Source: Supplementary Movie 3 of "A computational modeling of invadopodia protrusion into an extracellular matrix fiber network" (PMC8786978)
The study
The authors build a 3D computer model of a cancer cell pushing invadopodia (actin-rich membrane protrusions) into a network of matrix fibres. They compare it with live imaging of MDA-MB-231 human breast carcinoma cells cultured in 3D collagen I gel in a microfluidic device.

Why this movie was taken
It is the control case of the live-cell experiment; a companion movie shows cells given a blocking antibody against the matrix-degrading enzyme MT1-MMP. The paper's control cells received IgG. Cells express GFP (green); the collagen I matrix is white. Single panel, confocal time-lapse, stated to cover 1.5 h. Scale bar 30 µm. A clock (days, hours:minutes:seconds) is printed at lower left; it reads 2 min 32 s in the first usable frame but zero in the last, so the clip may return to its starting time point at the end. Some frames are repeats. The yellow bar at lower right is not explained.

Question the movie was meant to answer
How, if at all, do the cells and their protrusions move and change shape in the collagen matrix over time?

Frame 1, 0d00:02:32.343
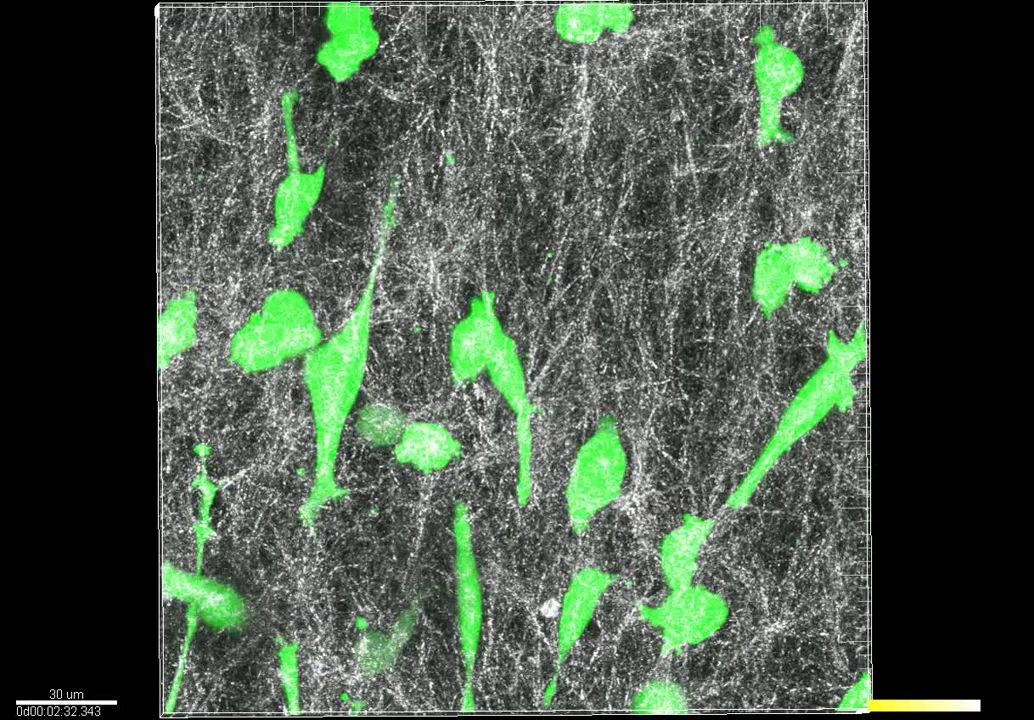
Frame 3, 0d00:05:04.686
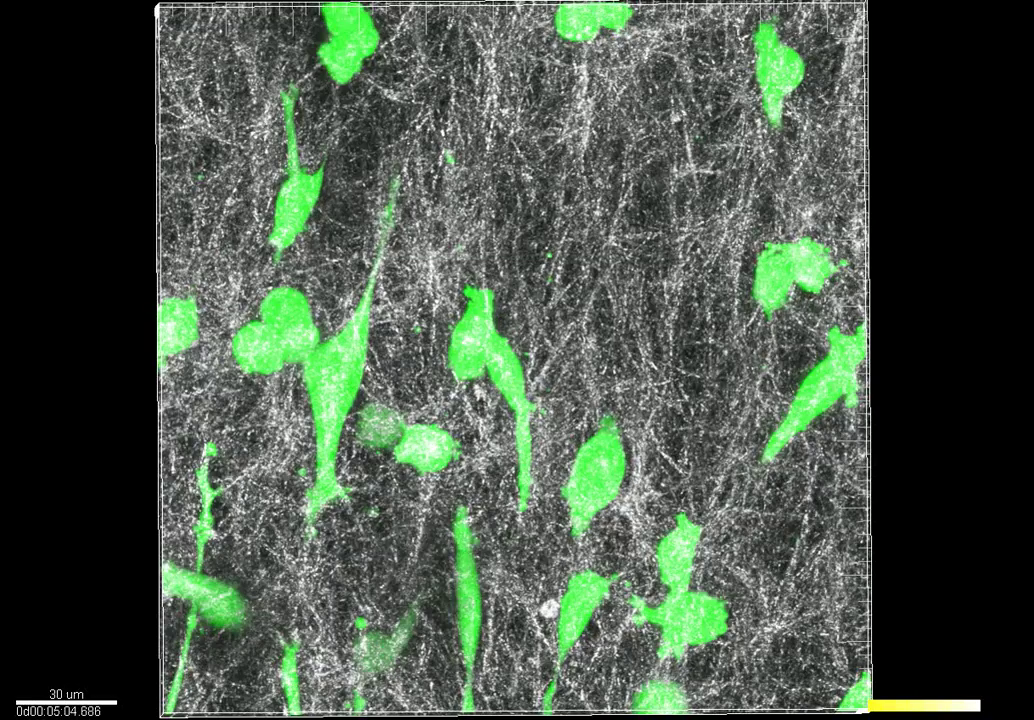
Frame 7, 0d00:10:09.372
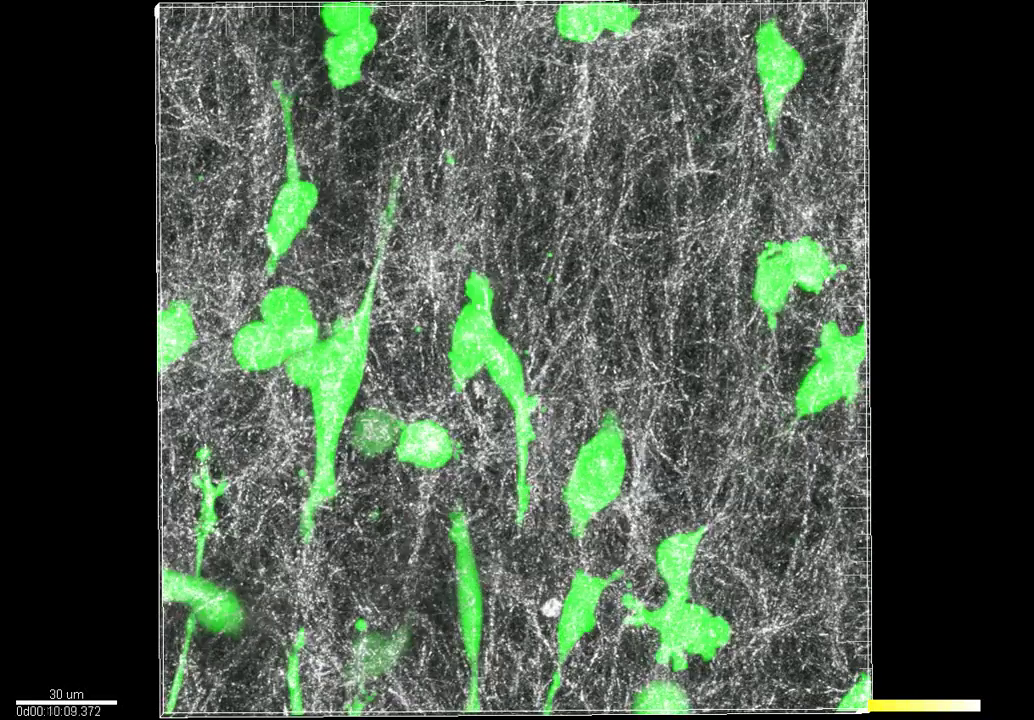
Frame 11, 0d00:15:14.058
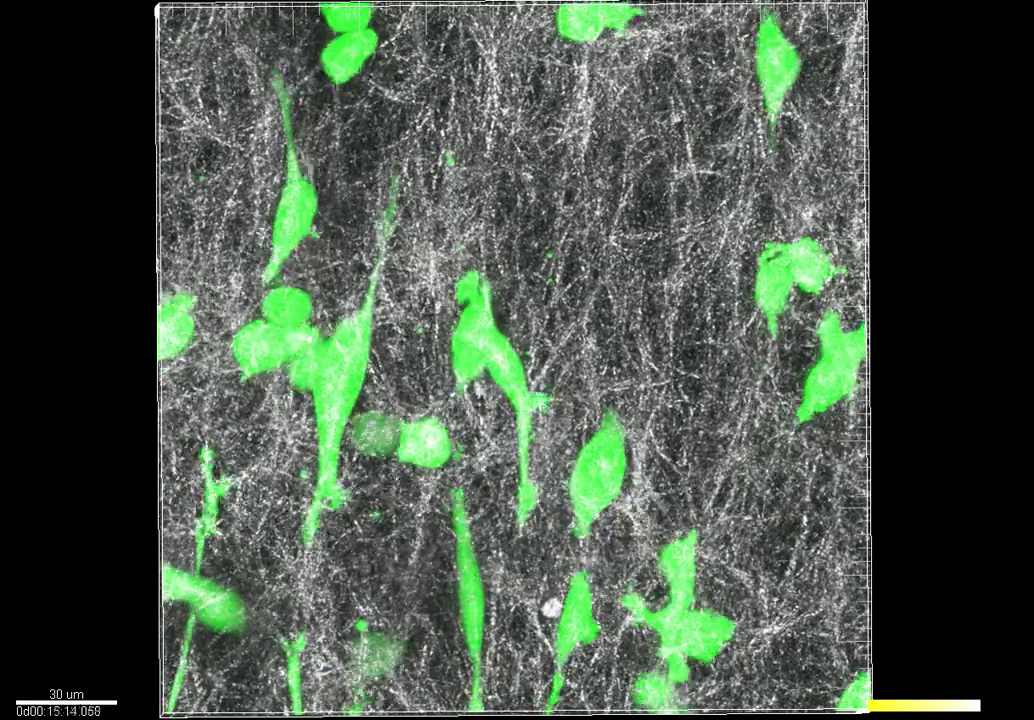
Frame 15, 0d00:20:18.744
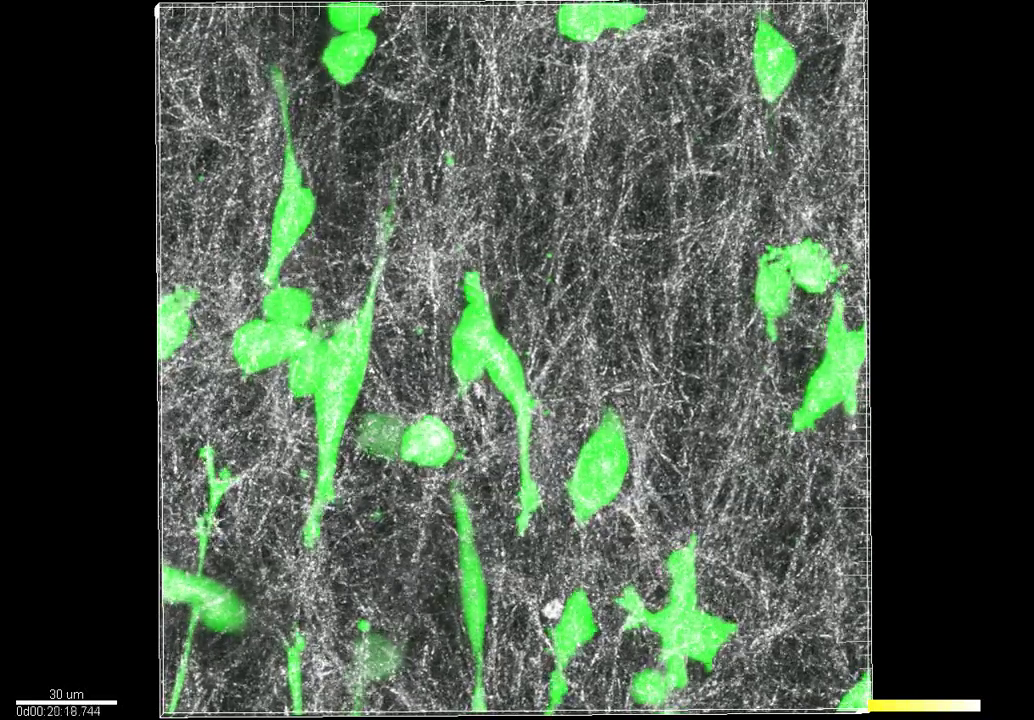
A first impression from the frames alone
The recoiled cell regrows along almost the same line it retreated along. Seen: the lower process collapses along its own axis between about 2.5 and 10 min. It then re-extends for an hour along nearly the same oblique line, about 35° off the main fibre axis, and ends close to its old reach. Inference: the cell may have left a memory in the gel, such as fibres aligned by earlier traction, an opened channel, or a thin residual retraction fibre. Contact guidance by the overall fibre axis would not predict this direction. Retained internal polarity or the straight cell body is the simpler explanation.

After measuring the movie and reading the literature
Withdrawn cancer cell arm regrows along its path
In one breast cancer cell in collagen, an arm pulled back 35 µm within about ten minutes and over the next hour regrew about three quarters of that length along almost the same line; what guided it was not tested.

What guides the regrowth was not tested: this needs many retractions, z-stacks and a membrane dye, which the movie cannot supply. What is seen is one event in one cell.

An elongated breast cancer cell at the right edge of the control movie abruptly loses a long arm. The tip retreats 34.8 µm, nearly all between 2.5 and 10 minutes and at up to 6.8 µm/min, then regrows 25.3 µm over the next hour at about 0.4 µm/min. Net directions agree to within a degree (37.6° and 37.9° from vertical); the fitted lines differ by about 5° and the regrowing tip stays within 2.3 µm of the old line. At the end 95% of the regained area lies in the vacated footprint, and rotating that patch by 20° would halve this. Drift and repeated frames do not explain it. Only 73% of the lost length returns, and short segments of the regrowth bend.

Retracing is not general. Of four receding ends measured, chosen by eye, two refill most of the lost ground and two end with 2-3% refilled. The second positive lies nearly along the fibres and its direction test is broad, so only one of four shows the off-axis form.

On cause, evidence points both ways. After recoil the visible body axis swung to about 20° and fibres in the corridor lie at 16-22°, yet the arm regrew at 38-42°. That argues against the average fibre axis or the current body axis alone. But the field edge cuts the cell, and the line from its centre to its remaining pointed corner stayed at 32-37°, so retained polarity explains the event about as well. Thin green strands remain just ahead of the collapsed tip, and a strand persists in the second cell. Averaged residual green is not proof: compression blocks are visible and other vacated areas vary as much. Collagen showed no large immediate recoil, no specially angled corridor and no dark channel, though a projection could hide a pore.

The antibody movie shows no comparable retreat and so tests nothing about the enzyme. The passages and figure read in the paper give tip speeds and general activity, not paths. Reoccupying a footprint along retraction fibres is known for dividing cells, and attraction to old footprints for cells on patterned surfaces. What remains new is a single suggestive example in 3D collagen, with membrane or matrix trace and internal polarity equally open.

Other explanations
1) Retained polarity or pointed corner. For: centroid-to-tip direction 32-37° throughout; the base never disappears. Against: visible long axis swung to about 20°, though clipping may cause this. About 45%; not excluded.
2) Fibre contact guidance. For: corridor collagen is tilted towards the path (16-22° against 7° overall), its coherence is sometimes higher than in side corridors (0.32-0.55 in the centre), and oblique bundles are visible near the old tip. Against: the path is tilted 16-22° further, and side corridors have similar angles. Single fibres are unresolved. About 10% alone.
3) Gel strained or aligned by traction. Between frames 1 and 5, while the tip retreats about 28 µm, most tracked patches move 0-1 px (at most 0.4 µm), one moves 2 px and one 3 px at poor correlation (0.41); by frame 9 some move 3-6 px and by frame 21 up to 7 px near the other cell pair. No large immediate recoil seen; small or later strain is not excluded.
4) Opened channel. Corridor brightness 100-105 lies within the 83-120 of side corridors: no dark track. A depth projection would hide a narrow pore. Not excluded.
5) Artefact (drift, repeats, focus). Drift at most 0.4 µm and repeats removed. Cell area falls 6281 to 4315 and returns to 6696 px, so partial exit from the imaged depth cannot be fully ruled out. Unlikely, since the arm shortens progressively.
6) Chance. Direction-specific overlap in the main case, but n=1 off the fibre axis and 2 of 4 ends overall.

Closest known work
Nearest opened: PMC7614879: retraction fibres keep a memory of cell shape through mitosis and daughters respread along them to reoccupy the footprint. Same: a vacated footprint is reoccupied. Differs: dividing cells, mainly 2D, tested causally. Left as new: one (inferred) non-dividing cancer cell's arm retracing in 3D collagen, cause unknown.
PMC8257581 (opened): MDCK cells leave footprints on 1D/2D patterns that attract them back. Differs: whole-cell migration over hours, not an arm in a gel.
PMC5662575 (opened): individual protrusions are guided by local fibres; protrusions on oblique fibres tend to retract, though one persisted on an errant fibre. Differs: no regrowth along an old path in the passages read.
PMC4589685 (opened): fibre alignment directs protrusions in 3D collagen. No retrace measure in the passages read.
PMC6414652 (opened): adhesion failure with matrix recoil and cell translocation. Differs: large recoil, none seen here.
PMC3531413 (opened): retraction and extension of fibroblast processes under imposed stretch in 3D.
PMC13365295 (search result only): model of cells responding to their own remodelling over retraction cycles.
PMC4380184 (zyxin and temporal control of 3D migration): tried, not in the open collection, so a potentially close paper remains unread.

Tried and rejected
General rule that cells retrace: rejected; two lower-field ends had refilled only 2-3% of lost ground by the end (overlap 40% and 9%), though earlier they had refilled 16-18% (overlap 59-87%) and 28-49% (overlap 50-60%). Those cells also move, so they are not clean controls.
Second cell as independent proof: weak. Its overlap is 82%, but rotating by -10° gives more (89%) and by -20° the same (82%), so its direction test is broad.
Large gel recoil as a cue: not seen between frames 1 and 5; the matching reports shifts of 5-7 px elsewhere or later, but some correlations are only 0.3-0.5.
Corridor-specific fibre angle and dark channel: not found.
Mean green residue as proof of a tether: rejected.
Whole-movie map of lost-then-regained pixels: dominated by edge flicker, not used for counts.

